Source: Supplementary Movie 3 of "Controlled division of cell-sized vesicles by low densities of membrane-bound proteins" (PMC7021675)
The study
The authors make cell-sized giant unilamellar vesicles (GUVs) from synthetic lipids, with no living cells, and bind His-tagged fluorescent proteins to the outer side of the membrane through NTA anchor-lipids. They test how the amount of bound protein relates to membrane curvature and vesicle shape.

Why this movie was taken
It gives a three-dimensional view, reconstructed from confocal z-stacks, of a GUV before and after GFP is added to the outside solution. The membrane contains 1 mol% anchor-lipids (DGS-NTA) and is shown in red (membrane dye, usually DiD in this study). Some frames carry the label "+GFP"; GFP goes from 0 nM to a final 7.8 nM. A faint green signal in labelled frames is probably GFP, but the legend does not say so. Single panel, 14 frames, scale bar 5 µm. No clock is printed and the frame interval is not given; it is unclear whether successive frames are different times or different views of a reconstruction.

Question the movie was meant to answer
Does the shape of the vesicle change when GFP is added outside, and if so how?

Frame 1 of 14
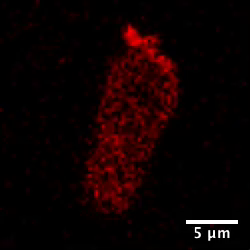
This is a cell-free system: a giant vesicle, a single closed lipid bilayer around water, with nothing but the membrane's own mechanics to set its shape. Lipids barely stretch and water content is fixed by osmotic balance, so shape follows from the area-to-volume ratio and from any preferred curvature arising when the two leaflets or the solutions they face differ. About one lipid in a hundred carries an NTA headgroup that can capture the His-tag of GFP. Since GFP will be added only outside, it should bind the outer face alone and could make the bilayer prefer to bulge outward; in earlier work nanomolar His-tagged GFP was enough to do this on giant vesicles [PMC10784401]. The experiment asks whether such a coat can reshape a whole vesicle.

This frame carries no GFP label, so it probably shows the bare starting state. The vesicle is elongated, roughly 18 µm long including a terminal knob and 5–7 µm wide, with one end broader than the other. A sphere has the least area for its volume, so this vesicle must be deflated, with spare membrane available for remodelling. The membrane dye is concentrated in the knob at the broad end, probably where extra membrane is attached or folded: a small bud, tubules or a lipid clump. The bright shoulder beside it may simply be bilayer seen edge-on. Elsewhere the body is filled with grainy dye signal and has no continuous rim, which fits bilayer seen face-on near a cap rather than lipid domains.

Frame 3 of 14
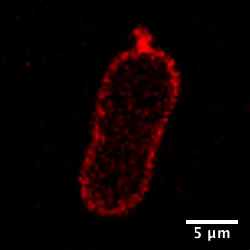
The vesicle has probably not remodelled. It still carries no GFP label, and its length and tilt are nearly the same. What changes is how the bilayer is cut: a filled, grainy body gives way to a thin, continuous rim around a dark lumen, first at the broad end and then along the whole length, as expected if the view moves from near the vesicle's surface to its middle. Thermal undulation could account for small shifts in the outline, so time and depth cannot be fully separated.

The mid-section shows one closed, tube-like compartment about 17 µm long and 7 µm wide, with rounded ends and only a shallow waist, where it narrows to about 6.5 µm from 7.5 µm at the broad end. A deflated vesicle can hold such a shape at low bending cost, with no narrow neck. The broad end still carries a dye-rich stalk about 2 µm long, probably attached membrane or a lipid clump.

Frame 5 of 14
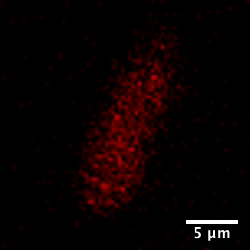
The vesicle probably keeps its bare, tube-like shape, and the bilayer is now being cut near its opposite cap. The membrane rim first blurs and fills in at the broad end while staying sharp at the narrow end; then the lumen gives way to a dim, grainy patch with nearly the same tilt. A curved bilayer would look like this as the focal plane leaves the lumen and grazes membrane face-on. Rupture or collapse is less likely, since no fragments or bright aggregate appear, though a single pass cannot exclude fluctuation during the scan.

Membrane caps on both sides of the lumen support one closed, elongated compartment. Because the broad end fades first, the vesicle's long axis is probably tilted. The dye-rich stalk shrinks to a knob and then disappears, so it is probably a local attachment near the mid-plane rather than a ridge over this cap. No GFP label is present, so this remains the likely baseline.

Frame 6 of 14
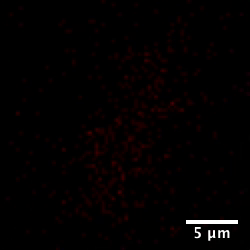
The vesicle itself probably has not changed; the focal plane has now passed beyond its last membrane cap. The dye signal falls to sparse specks in a faint haze that keeps roughly the vesicle's length and tilt, as expected from out-of-focus light reaching a plane just outside the bilayer. Bursting is less likely: lipid does not vanish when a vesicle ruptures, and neither fragments nor a bright spread patch appears. Bleaching or drift could add to the dimming, but would not by themselves explain the earlier order of cap, hollow lumen and cap.

This strengthens the reading of one closed compartment, now followed from membrane on one side to beyond membrane on the other. With no GFP label yet, it probably completes the bare baseline: a deflated, elongated vesicle with spare area and no narrow neck in the sections seen. The z-step is not given, so its depth, and hence how deflated it is, cannot be calculated.

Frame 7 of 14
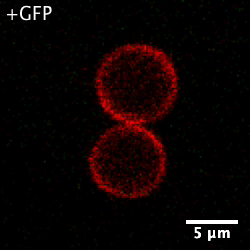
With GFP now outside, the tube-like vesicle has become two nearly equal spheres, about 7.8 and 7.3 µm wide, meeting at a constriction too narrow to resolve. The membrane signal there is as strong as the rims themselves, so no gap separates them: this looks like a dumbbell, which the movie's legend describes as a transient stage. Taking the earlier tube as roughly as deep as it was wide, its area nearly matches that of the pair, but its volume is some 10–20% larger. Two near-equal spheres enclose less water for a given membrane area than the tube did, so either the tube was flatter than assumed, or some water was lost. Existing membrane is enough, and nothing suggests rupture.

GFP bound to the outer leaflet probably makes the bilayer prefer to bulge outward. In membrane theory, a closed neck is stable once the preferred curvature reaches the mean of the two spheres' curvatures [PMC10784401], here only about 0.27 per µm, so a sparse coat could suffice. GFP appears only as faint specks, with no clear rim, so binding is inferred.

The transition itself is not shown, and its speed is unknown. This section cannot distinguish an open neck, a closed one or two separated vesicles touching.

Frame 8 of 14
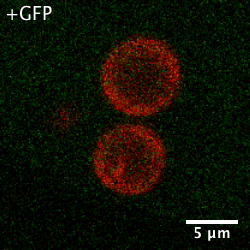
The single vesicle has now probably divided into two closed daughters. A gap of about 0.8 µm separates two intact round membranes, roughly 7.5 and 6.9 µm wide. An off-centre section could open an apparent gap between touching spheres, but it would not move their centres apart. The centres go from about 7.4 to 8.0 µm apart, more than the two radii measured earlier allow for direct contact. A thin, unresolved lipid tether remains possible, as does separation before the previous frame.

In membrane theory, outward preferred curvature beyond that needed to close a neck squeezes it further, and giant vesicles coated with His-tagged GFP were found to cut their necks once this force passed about 20 pN, with no division protein [PMC10784401]. Bound GFP probably supplies that curvature here, and the legend describes division at this stage, but the cut itself is not shown.

The GFP-channel haze is much stronger, yet as strong inside the compartments as outside. An intact membrane should keep outside GFP out, so most of this haze is probably background or detection rather than extra protein in solution, and it hides any weak rim. The grainy rims and smaller lower circle suggest an off-equator section. The bright patch there could be attached or enclosed lipid.

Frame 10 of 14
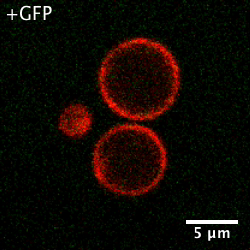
The two large compartments now look like separate daughters, each holding its shape as the confocal section reaches its equator. Both grainy rims sharpen into smooth, closed membranes around hollow lumens, 7.8 and 7.1 µm wide. Such round outlines suggest each has little spare area left, unlike the deflated parent.

With both spheres cut near their widest, a closed neck would bring the two membranes into contact here, as in the dumbbell. Instead a dark gap of about 0.3–0.5 µm remains, and its dye signal is no more than the blur of two separate rims. The centre spacing, 7.8–7.9 µm, stays above the dumbbell's 7.4 µm although the spheres have not grown. This favours division, though a tether too thin to see is not excluded.

GFP now outlines both membranes: its signal on the rims is about three times that in the lumen or in the solution outside. It is probably protein held by the NTA lipids, although some bleed-through from the membrane dye cannot be ruled out.

Beside the pair, a faint haze becomes a filled, 3 µm-wide disc of membrane dye that also carries GFP signal, most likely the cap of a small neighbouring vesicle coming into focus. Its origin, a third daughter or an unrelated drifter, is unknown.

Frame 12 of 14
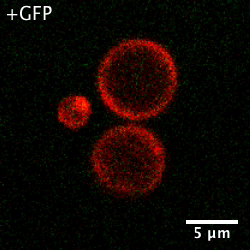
The two large daughters are probably mechanically stable, and the focal plane is leaving the smaller one first. Its sharp membrane rim softens and its lumen fills with grainy dye signal, as expected when a closed bilayer is cut more obliquely near its cap, while its larger partner keeps a clear rim. Their widths (about 7.7 and 7.0 µm) and centre spacing (7.7–7.9 µm) barely change, so I see no further remodelling. The narrow gap between them persists.

GFP still outlines the membranes, clearest where the dye rim is sharp and spreading over the smaller sphere as its cap is grazed. This fits protein spread over the whole outer surface rather than gathered in patches or where the neck was, though dye bleed-through could add to it.

The 3 µm neighbour is more mobile: it moves about 0.8 µm, then stays nearly still. Thermal motion could carry a free vesicle this far within seconds, so it is probably not rigidly fixed to the pair. It briefly shows a darker interior, supporting a closed vesicle, and a dye-rich patch about 1 µm wide, probably enclosed or attached membrane. It carries GFP signal too, so its membrane probably also bears anchor-lipids, but neither this nor the patch establishes its origin.

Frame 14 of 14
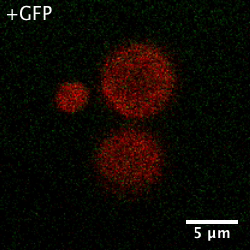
The two daughters are probably holding their round shape as the confocal section moves from the hollow lumens onto curved caps. Both sharp membrane rims give way to dim, grainy discs that narrow to about 6.9 and 5.8 µm, the smaller compartment filling in first, and the dark gap widens to roughly 1 µm, as two round caps should show away from their equators. The GFP signal changes in the same way, from rims to faint discs, so it follows the membrane.

Their centres lie about 7.5 µm apart, a little closer than before. The blurred caps make this uncertain, but nothing shows a rigid link holding the pair at constant spacing. The daughters stay neighbours all the same, perhaps through weak adhesion, a fine tether, or simply because both have settled on the chamber floor.

The 3 µm neighbour wanders independently, moving about 1.5 µm and losing its dye-rich patch, which probably left the section.

The movie thus supports remodelling from a tube through a dumbbell to two separate spheres after GFP addition. GFP signal on the membranes makes bound protein the likely cause, but the cut itself and the absence of a fine tether are not shown.

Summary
The system is a closed lipid bilayer with no cells or division proteins. Its shape depends on area-to-volume ratio and on curvature preference. NTA lipids can hold His-tagged GFP on the outer leaflet; that asymmetry can favour outward bulging, close necks and, if strong enough, cut them [PMC10784401].

No clock is printed, so times are frame numbers only. Frames 1–6, without a GFP label, probably scan one deflated, tube-like vesicle about 17 µm long and 7 µm wide, from one membrane cap, through the lumen, to beyond the other cap. By frame 7, labelled +GFP, two rounded compartments about 7.8 and 7.3 µm wide meet at an unresolved junction, a dumbbell. Their area is close to my estimate for the tube; their volume is perhaps 10–20% smaller, so the tube may have been flatter than assumed or some water may have been lost. Frames 8–14 probably scan two separate spheres through their equators and onto caps, beside a mobile 3 µm vesicle. A GFP outline follows the membranes, clearest in frames 10–12.

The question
The vesicle's shape differs clearly before and after GFP: frames 1–5 show one elongated compartment, frame 7 a dumbbell, and frames 8–14 two round compartments. Because the transitions are not shown, identity with the original vesicle rests on the labels, similar position, approximate area match and the legend, which describes a prolate vesicle passing through a transient dumbbell and dividing.

Division is well supported. The membranes meet in frame 7, but in frames 9–11, with both spheres cut near their equators, a gap of 0.3–0.5 µm separates them and the centres are 0.4–0.5 µm farther apart. A closed neck would keep them in contact; only a very thin tether could escape notice. GFP binding is the likely cause, since GFP signal sits on the membranes at about three times its level inside or outside. Some of this could be dye bleed-through, and osmotic or mixing effects are not excluded. In the study's washout movie the GFP outline fades while the membrane dye stays, which supports reading it as bound protein.

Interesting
The two daughters stay within 0.3–0.5 µm of each other at their equators, while the small vesicle moves about 2.4 µm between frames 10 and 14. They could share a fine tether, adhere weakly, or rest on the chamber floor. I am moderately sure of the contrast, not its cause. Bleaching the membrane dye on one sphere would test lipid exchange through a tether; gentle flow would test attachment.

The 3 µm vesicle could be a third daughter, perhaps from the parent's dye-rich stalk, or an unrelated drifter. I have low confidence in either. Continuous volumetric imaging during GFP addition, with the parent's membrane uniquely labelled, would tell.

The GFP-channel haze is as strong inside the lumens as outside. Either most of it is detector and out-of-focus background, which I think likelier, or GFP entered during remodelling, which would weaken the leaflet asymmetry. An impermeant solution dye would test entry, a dye-only control would measure bleed-through, and untagged GFP would separately test whether binding drives remodelling.

